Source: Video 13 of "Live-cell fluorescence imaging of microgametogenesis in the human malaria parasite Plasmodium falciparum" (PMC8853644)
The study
The authors develop a way to film living male gametocytes of P. falciparum (NF54 strain, grown in human red blood cells) as they turn into male gametes (microgametes), using commercial dyes and a widefield microscope. They also use it to test inhibitors.

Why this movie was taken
It is one of several examples of the late stage, exflagellation, which begins about 15 min after activation. Gametocytes were activated at room temperature in medium containing xanthurenic acid. No drug treatment is mentioned for this movie. SiR-tubulin (magenta) labels microtubules, including those of axonemes, the microtubule cores of the future gametes' flagella; DNA and the red cell membrane are not shown. Single panel, one focal plane (not a projection), 100x oil objective, so parts can leave focus. Frames were taken with no delay between them; the exact interval, the start time and the scale are not given, and no clock or scale bar is visible in the frames supplied. The paper does not identify the very bright spot at the bottom edge.

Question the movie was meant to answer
How do the tubulin-labelled structures of a parasite at this stage change in position, shape and visible length over time?

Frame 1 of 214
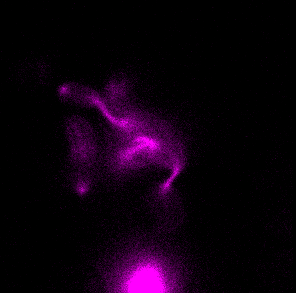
This is a male gametocyte of *P. falciparum* late in its conversion into gametes. In other work, cooling and xanthurenic acid trigger cGMP and calcium signalling. The cell then replicates its genome three times within minutes and assembles up to eight axonemes directly in its cytoplasm. The parasite also escapes its red cell, and dynein-driven axoneme bending helps pull each gamete, ideally carrying one genome, out of the shared body. SiR-tubulin reports the microtubules, so the movie can follow how axonemes bend, move and emerge, but not whether DNA goes with them.

The parasite already appears to be exflagellating. Its brightest tubulin lies in a short, bent central mass, probably several axonemes overlapping in the residual body, amid a diffuse haze that may be out-of-focus axonemes or dye in the cell. From this region a wavy filament reaches outward to a small bright tip, while a shorter, straighter one projects on the opposite side. Both are probably axonemes of emerging gametes, though their attachment to the body cannot be confirmed. An isolated spot with a faint smear beside it may be another axoneme crossing the focal plane, so visible length understates true length. One still frame cannot show beating. The intense neighbouring spot remains unidentified.

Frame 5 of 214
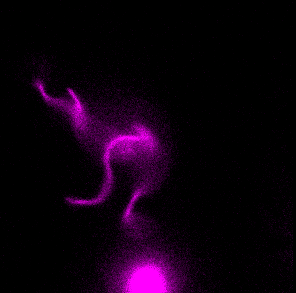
The axonemes are actively bending while still held in the residual body. The one on the far side of the body swings outward with a hooked end, then sweeps back under the body within four frames, while the bright centre stays nearly in place. Such reversing, independent bends fit dynein sliding microtubule doublets against each other. Drag from these strokes probably helps tug the gametes free, but no gamete detaches here.

The central mass now runs continuously into a long S-shaped filament, so I would revise my first reading: much of that mass is probably the base of one axoneme, perhaps overlapped by others. The formerly isolated spot was probably this filament's outer part cut by the focal plane. Its gain in visible length therefore most likely reflects reorientation into focus rather than tubulin assembly. The opposite filament group now shows two tips, suggesting at least four axonemes, unless one is folded back. Frame sampling is too sparse to give a beat frequency.

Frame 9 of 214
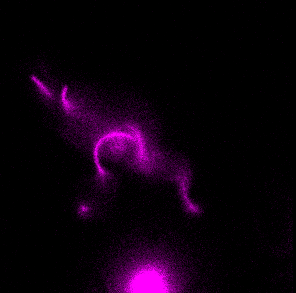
The axonemes keep beating from a nearly stationary base, and none of them breaks free. The axoneme under the body curls into a hook, then swings outward to the far side between two neighbouring frames, much as it stood before its earlier inward sweep. That return suggests a repeating, dynein-driven stroke, though one repeat gives no frequency.

The S-shaped axoneme loses its visible outer half abruptly, while its arched base holds its place and a spot reappears beyond the cut end. This supports reading the spot as the same axoneme crossing the focal plane: its beat is three-dimensional, and its apparent shortening is not depolymerisation. The steady arch is probably still held by the residual body, while the free outer part does most of the bending.

Opposite, the paired tips now move independently, and one filament can be traced separately toward the body, so two axonemes there, and at least four overall, look more likely than one folded back.

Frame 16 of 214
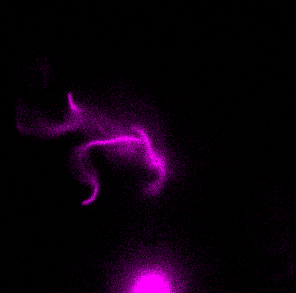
The axonemes are now behaving differently from one another within the same cell, so each probably controls its own dynein activity. The one on the far side swings outward, shows as a continuous filament running to the body, then passes in and out of focus and ends hooked inward beneath it. That continuity strengthens the case that it is still attached.

The S-shaped axoneme is almost stalled by comparison. Once its outer half returns to focus, the hooked end barely moves, while its arch slowly flattens and the segment between them blurs out of the plane. I would therefore correct my earlier view that its free outer part does most of the bending. The stall could reflect a pause in dynein activity or an obstacle, perhaps a neighbouring cell or the coverslip.

Of the opposite pair, one tip stays nearly fixed while the other sweeps widely, supporting two axonemes emerging close together. At the body's edge, two strands now appear to cross, probably separate axoneme bases. No gamete detaches.

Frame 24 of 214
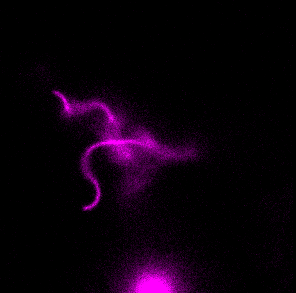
The S-shaped axoneme has resumed bending, so its stall was a temporary slowing rather than permanent jamming. Its arch steepens close to the body while the outer hook straightens. The bend then reappears farther out and the hook re-forms, restoring much of its earlier shape. This is consistent with dynein-driven bends travelling outward from the body, although the sampling cannot prove propagation. Outward need not mean base to tip: in other work *Plasmodium* axonemes leave the parent cell basal body first (PMC8789139), so the end still held in the body may be the distal one. Nearly its whole outer length is now in focus, which again explains the gain in visible length without tubulin growth.

The far-side axoneme shifts from curling beneath the body to projecting outward, mostly out of focus. Because the S-shaped filament repeatedly looks continuous with this strand through the body, I would soften my earlier count: they may be two overlapping axonemes or parts of one. On the opposite side, separate pieces now line up as one wavy filament reaching the body. A second axoneme there remains likely from the earlier independent movements, but it is not resolved now. No gamete detaches.

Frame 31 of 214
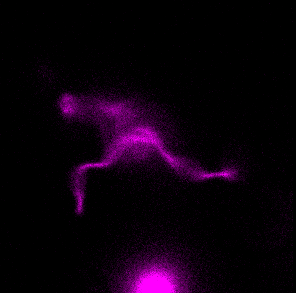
The axonemes keep beating from the same body, and the S-shaped one again behaves like a filament carrying bends toward its tip. Its near-body arch flattens and the main curve shifts outward to a sharp elbow, then the terminal hook opens into an almost straight limb. Shape changes little at first, then quickly over the last few frames, so its activity is still uneven.

On the opposite side, a strand's meeting point with the S-shaped axoneme shifts outward before the two part, indicating crossing filaments rather than a branch. Two segments then separate there, strengthening the case for two axonemes, before both blur.

The far-side axoneme ends long and outward. A fragment that came and went nearby was probably its outer part crossing focus. Because a faint streak beneath the body coexisted with it, my earlier single axoneme sweeping between these positions may have been two alternately in focus. No gamete visibly detaches.

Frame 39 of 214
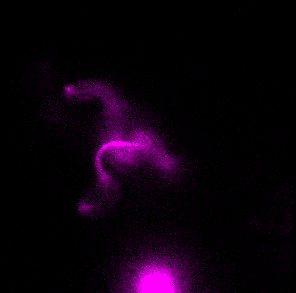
The far-side axoneme is now beating in a regular pattern. It is fully extended at frames 31, 34 and 37, as it was at 28, and between these it shows only a shorter inner part, at 32, 35 and 38 with at most a faint distant spot, probably its tip out of focus. The apparent period is therefore three frames. A faster beat could give the same period by aliasing, so the true frequency stays unknown. The pattern is not seen at 39.

The S-shaped axoneme keeps bending from the part held near the body and has rebuilt its S shape, but it does not share that three-frame rhythm, which favours separate control. It loses the outward elbow, then a tight bend forms beside the body while the outer part curls the opposite way, as expected when dynein starts a new bend close to the body before the previous one has left the free end.

In the opposite pair, two tips separate and then share one arched path to the body, suggesting two axonemes lying close together or bundled. No gamete visibly detaches.

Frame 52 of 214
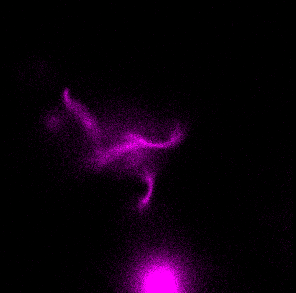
The far-side axoneme now makes wide outer swings around an almost stationary body: it points down from the body at frame 42, stretches outward in an S at 46, and hooks upward at 47 and again at 52. Its three-frame pattern is no longer clear.

The S-shaped axoneme holds its near-body hook through frame 41, then its outer part disappears and only the arch near the body stays in focus. It has probably turned out of the focal plane, since a piece reappears at 45–46 close to where its outer part last lay. At the same time a second strand curves separately beneath the body from frame 43, so this lower strand is probably another axoneme, distinct from both the S-shaped and the far-side ones.

In the opposite pair, one tip stays nearly fixed while its shaft alternates between arched and straight. It may be held by an unseen surface or red cell. A second segment appears separately from frame 44, again favouring two axonemes. Isolated pieces come and go, consistent with focal crossings, so none can be called a released gamete.

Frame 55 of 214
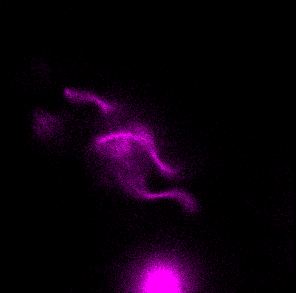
The parasite is now beating two axonemes on the same side of the residual body, each along its own path. The lower strand beneath the body curls tightly inward by frame 53, uncurls downward at 54, then swings outward by 55 with an opposite bend near the body and the earlier bend farther out. The far-side axoneme drops from its upward hook, nearly vanishes out of focus at 54, then returns pointing obliquely away. Both sequences fit dynein-driven bends travelling outward, though each step is large enough that intermediate shapes may be missed.

With both filaments in view throughout most of the interval, two separate axonemes look more likely. The lower strand's inner end fades into haze leading back to the body, which also supports its separation from the S-shaped axoneme, although an out-of-focus loop remains possible.

On the opposite side, the fixed tip persists while its shaft leaves focus and returns arched, consistent with a held tip. Two strands briefly separate at the body's edge, probably overlapping inner ends. No gamete visibly detaches.

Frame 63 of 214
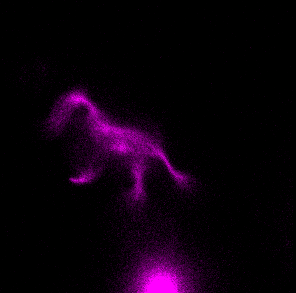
An axoneme comes back into view beneath the residual body. At frame 56 a short strand curls under the body beside the lower axoneme, both visible at once. It swings to that side at 57, and from 58 its hooked outer part stays almost in place through 63. It reappears where a piece was seen at 46, near the last tip of the S-shaped axoneme, so it is probably that axoneme refocused rather than a newly emerged one. Its blurred inner end may continue to the body out of focus, so it is not clearly a released gamete. Its outer part may be held or beating weakly.

The lower axoneme remains much more active, dropping from its outward swing into a long S-shaped curve by 58. Its later short stub, and the two aligned pieces at 62, fit focal cuts of a bending flagellum rather than breakage.

On the opposite side, both tips of the pair are sharp and separate at 56–57, which supports two axonemes. At 62–63 the near tip becomes the crest of a continuous arch leading on toward the second, most simply because the two then overlap. The central tubulin patch barely moves, and no gamete visibly detaches.

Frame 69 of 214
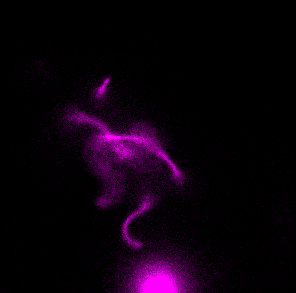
The parasite is now splaying its axonemes in several directions while most remain traceable to one nearly stationary body. In the opposite pair, two strands part at frames 64–65, one swinging upward and the other staying low, which confirms two axonemes there. As the upper one leaves the place where its tip had long stayed, that tip cannot have been permanently held. The upper axoneme looks cut off from 66, yet it joined the body a frame earlier, so its inner end has probably left focus. Release cannot be excluded.

The lower axoneme uncurls quickly from its stub into a long S by 65–66, then largely keeps that shape while shifting sideways. Its apparent separation at 69 is probably focal too, since a strand reached the body at 68.

The quiet segment beneath the body blurs at 66–67, and a hook reappears closer in on a hazy strand from the body. If it is the same axoneme, it is attached and mobile, not held. Five projections are visible at 68, although two could be one filament crossing the body.

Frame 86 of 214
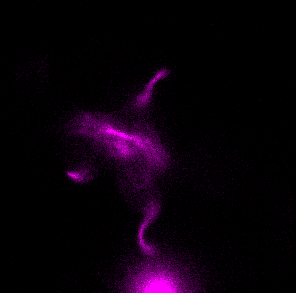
The parasite keeps beating its axonemes from an almost fixed residual body, but their activity now clearly differs. The lower axoneme curls tightly, sweeps sideways under the body at frames 75 and 80, and returns each time to a downward S. This fits repeated dynein-driven bending, although sampling every two or three frames cannot give a frequency. By contrast, the hooked axoneme beneath the body swings outward and its tip then hardly moves from 75 to 86. It may be quiescent or held there, so my earlier dismissal of holding was too strong.

The seemingly cut-off upper axoneme shrinks to a spot, becomes a faint ring across the body, then returns as a longer filament by 86. A filament turning steeply out of focus would look like this, without tubulin loss or regrowth. It stays nearby and its blurred inner end points toward the body, favouring attachment, but the gap leaves release possible. The axoneme opposite the pair fades by 83, probably also leaving focus.

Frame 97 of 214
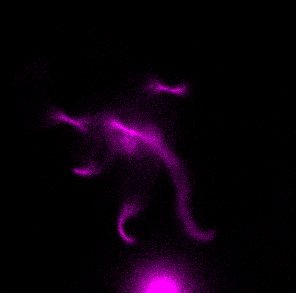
The parasite is still driving several axonemes from an almost fixed residual body, and one beats with large swings while others barely move. The far-side axoneme, which had faded earlier, returns as a distant spot at frames 88–89, extends straight outward at 90, takes an S-bend by 91, then leaves focus except for a distant spot. By 97 it is a long, downward arch with a hooked end, continuous with the body. Dynein-driven bending through depth explains this better than tubulin loss and regrowth in so few frames.

The upper axoneme swings from steep to nearly parallel with the body by 91, then flexes. Because its inner end no longer points at the body, my earlier argument for attachment is weaker. The lower axoneme abruptly changes from an S to a short hook after 91, and its hazy link to the body fades. Defocus of its inner part is likeliest, but neither filament travels away, so release is not shown.

The hooked axoneme remains nearly still. The lower member of the opposite pair stays on its own side, mostly out of focus, until a segment sharpens at 96–97. Five projections are visible at 97, supporting at least four axonemes.

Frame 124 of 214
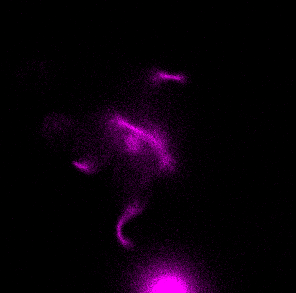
The parasite's large strokes end abruptly. Until frame 116 the far-side axoneme still beats widely from the anchored body: it drops straight down at 101, forms an S at 106, bends into an outward trough at 111–112 and returns to a downward S at 115, then lies outward again at 116. These shapes fit repeated dynein bending through depth. Within about two frames the swings stop, and from 118 to 124 only its inner part is in focus and hardly moves. The upper axoneme quietens at about the same time, so the change is not only one axoneme leaving focus. A shared cause such as falling ATP or light damage would fit, but neither is measured here.

The lower axoneme keeps its outer hook almost in place while its inner part straightens by 106 and re-curves. Its tip may be held or its beat weakened. Haze from the body toward it favours attachment.

The lower member of the opposite pair joins the body at 101–102, returns as an arch at 112–113, then blurs. The upper axoneme flexes without travelling away, and at 106 its inner end curves bodyward, partly restoring the case for attachment that I called weaker. The hooked axoneme barely moves, and no gamete visibly detaches.

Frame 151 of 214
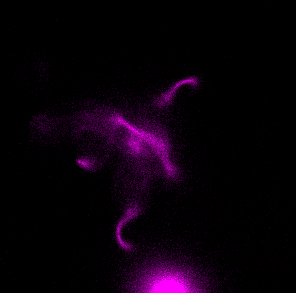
The parasite's axonemes remain quiet: across frames 124 to 142 they hardly change. The far-side axoneme, which had been making the largest strokes, now only shifts its inner part slightly, extending a little farther from the body around 133. Its outer part may still beat out of focus. The lower and hooked axonemes keep their shapes and places from one frame to the next, so no visible beat is being missed between them. Falling ATP, light damage from continuous imaging or adhesion to a surface could each explain this. In *P. berghei* gametes, glycolysis is the likely sole source of energy for beating (PMC4150949), so fuel could be limiting, but nothing here reports it.

The upper axoneme shows that activity has not stopped. Between 143 and 144 it changes in a single step from a short segment to a longer curve, which it largely keeps apart from a small outward displacement at 150–151. So sudden a gain in length means its inner part came into focus. That part slants toward the body before blurring, strengthening the case for attachment. Broad haze appears on the opposite side of the body by 151, probably the lower member of the pair out of focus. No gamete visibly detaches, so exflagellation may be stalling.

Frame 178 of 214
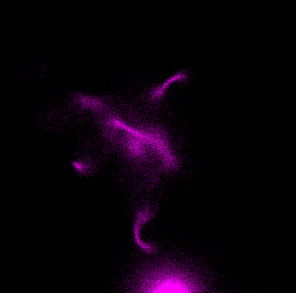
One axoneme now swings slowly while the rest of the parasite hardly moves. From about frame 157 to 178 the lower axoneme sweeps sideways beneath the body in small steps, turning roughly 10° about it with its outer hook preserved. The bending or tilting must therefore lie nearer the body, in the part that is out of focus. The upper axoneme returns from its brief displacement by 155 and then holds its direction, and the hooked one only creeps outward, so the parasite is not turning as one unit. The central filament's small changes of tilt do not follow the lower axoneme either.

Weak dynein activity in the hidden part of the lower axoneme is the likeliest cause, although slow passive relaxation or local fluid flow could also carry it. The moving tip argues against the lower axoneme being held there, but the hooked one may still be.

Some activity also persists in the opposite pair: between 173 and 178 its lower member emerges from haze as an outward segment, probably by tilting toward the focal plane. No gamete visibly detaches, consistent with exflagellation stalling.

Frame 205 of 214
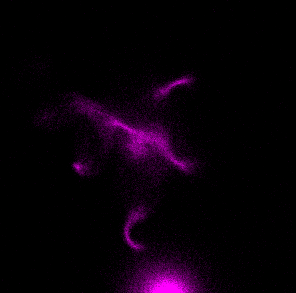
The lower axoneme reverses its slow sideways swing and then comes to rest, so it can still bend independently of the body. After drifting one way for about twenty frames it snaps back between frames 178 and 182, moves part of the way out again by about 189, and then holds its place and hook through 205. The upper and hooked axonemes barely move during the snap. A quick return by one axoneme fits residual dynein-driven bending or release of stored elastic strain, and tubulin alone cannot separate these.

The far-side axoneme also moves. Its visible part lengthens from the body at 198–201, with the outer end kinking outward, and the whole segment then swings outward by 205. The central filament keeps its position, so residual dynein-driven bending is again likely, although passive relaxation or tilting through focus could contribute.

The lower member of the opposite pair sharpens briefly at 187, then by 205 blurs into an almost continuous line to the body, favouring attachment. The upper axoneme only flattens slightly. No gamete visibly detaches, so exflagellation still appears stalled rather than completely inactive.

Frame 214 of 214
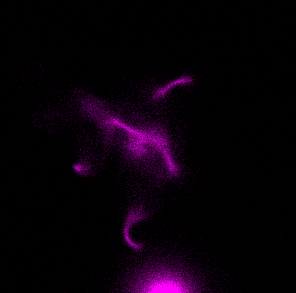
One axoneme is still bending while the rest of the cell is nearly still, so the parasite ends the movie with weak, local motility. The far-side axoneme lies mostly outward through frame 207, begins to tip down at 208–209, then drops steeply by 210–211 and stays there to 214, its outward kink mostly straightened. This reverses the swing seen by 205 while the central filament and other axonemes keep their positions, so body rotation cannot explain it. One-way passive relaxation also looks less likely than I allowed. Residual dynein activity is the best explanation, although its unseen outer part could be beating or being pushed by fluid.

The upper, lower and hooked axonemes hold their shapes, and the lower member of the opposite pair remains a blur reaching the body. No gamete visibly detaches by the end. The parasite built and beat several axonemes, but exflagellation appears incomplete here. Falling ATP, light damage or adhesion remain possible causes that tubulin alone cannot separate.

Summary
A male gametocyte of *P. falciparum* becomes gametes by replicating its genome and building up to eight axonemes in its cytoplasm. Other work shows that the axonemes swim out basal body first, each dragging a genome (PMC8789139), and that vigorous beating is needed to free the gametes (PMC4150949). SiR-tubulin shows several axonemes, probably at least four, already projecting at frame 1. Through about frame 69 they bend vigorously and largely independently around a nearly stationary residual body. The S-shaped axoneme forms and loses its arch and hook until it leaves focus after 41, and the far-side axoneme extends every third frame at 28–37. From 63–68 the axonemes splay in several directions. From frame 75 activity becomes uneven: the hooked axoneme, probably the S-shaped one refocused, hardly moves, while the far-side axoneme makes the largest strokes from 88 to 116. Those strokes stop within about two frames, and 118–142 is nearly still. Later only isolated movements remain: the lower axoneme swings slowly at 157–178 and snaps back by 182, and the far-side axoneme swings weakly at 198–211. No gamete visibly detaches by frame 214, so exflagellation appears incomplete here, although a release outside the focal plane cannot be excluded.

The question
The movie answers this partly. Changes in position and shape are clear: axonemes swing around the body, curl and straighten until 116, then become much quieter. Visible length also rises and falls, but mostly because filaments pass through one focal plane. The S-shaped axoneme loses its outer half at frame 7 and regains it by 11, and the upper axoneme lengthens in a single step at 143–144. Such quick changes argue against tubulin loss and regrowth. True length, beat frequency, exact axoneme number and attachment remain unresolved, because depth, scale and timing are missing; even the three-frame rhythm could be an aliased faster beat.

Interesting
First, axonemes in one cell behave differently: the far-side one repeats every three frames at 28–37 while the S-shaped one shows no such rhythm, and the hooked one is nearly still from frame 75 while the far-side one makes large strokes to 116. Dynein may be controlled separately in each axoneme, or some may be stuck to a surface. I am confident of the difference, not its cause. Fast volumetric imaging on non-adhesive surfaces would help.

Second, the large strokes stop abruptly at 116–118 without visible release, and the upper axoneme quietens at about the same time. Falling ATP, light damage or failed separation from the body could explain it. Motion also declines during three other exflagellation movies of this study, which have no stated drug treatment, so the decline is not peculiar to this cell and may reflect shared imaging conditions or normal exhaustion. I am confident of the decline, not its cause. Varying light dose, measuring ATP, and adding membrane and DNA labels would separate these and show whether each axoneme carries a genome.

Third, the lower axoneme swings slowly by about 10° over some twenty frames, then returns within about four, while the upper and hooked axonemes stay nearly in place. Weak dynein activity near the body, or stored strain suddenly released, could produce this. I am confident that it is one axoneme moving rather than the whole cell turning, less so of the mechanism. Three-dimensional membrane labelling, tracer beads and a dynein inhibitor would test attachment, flow and motor activity.

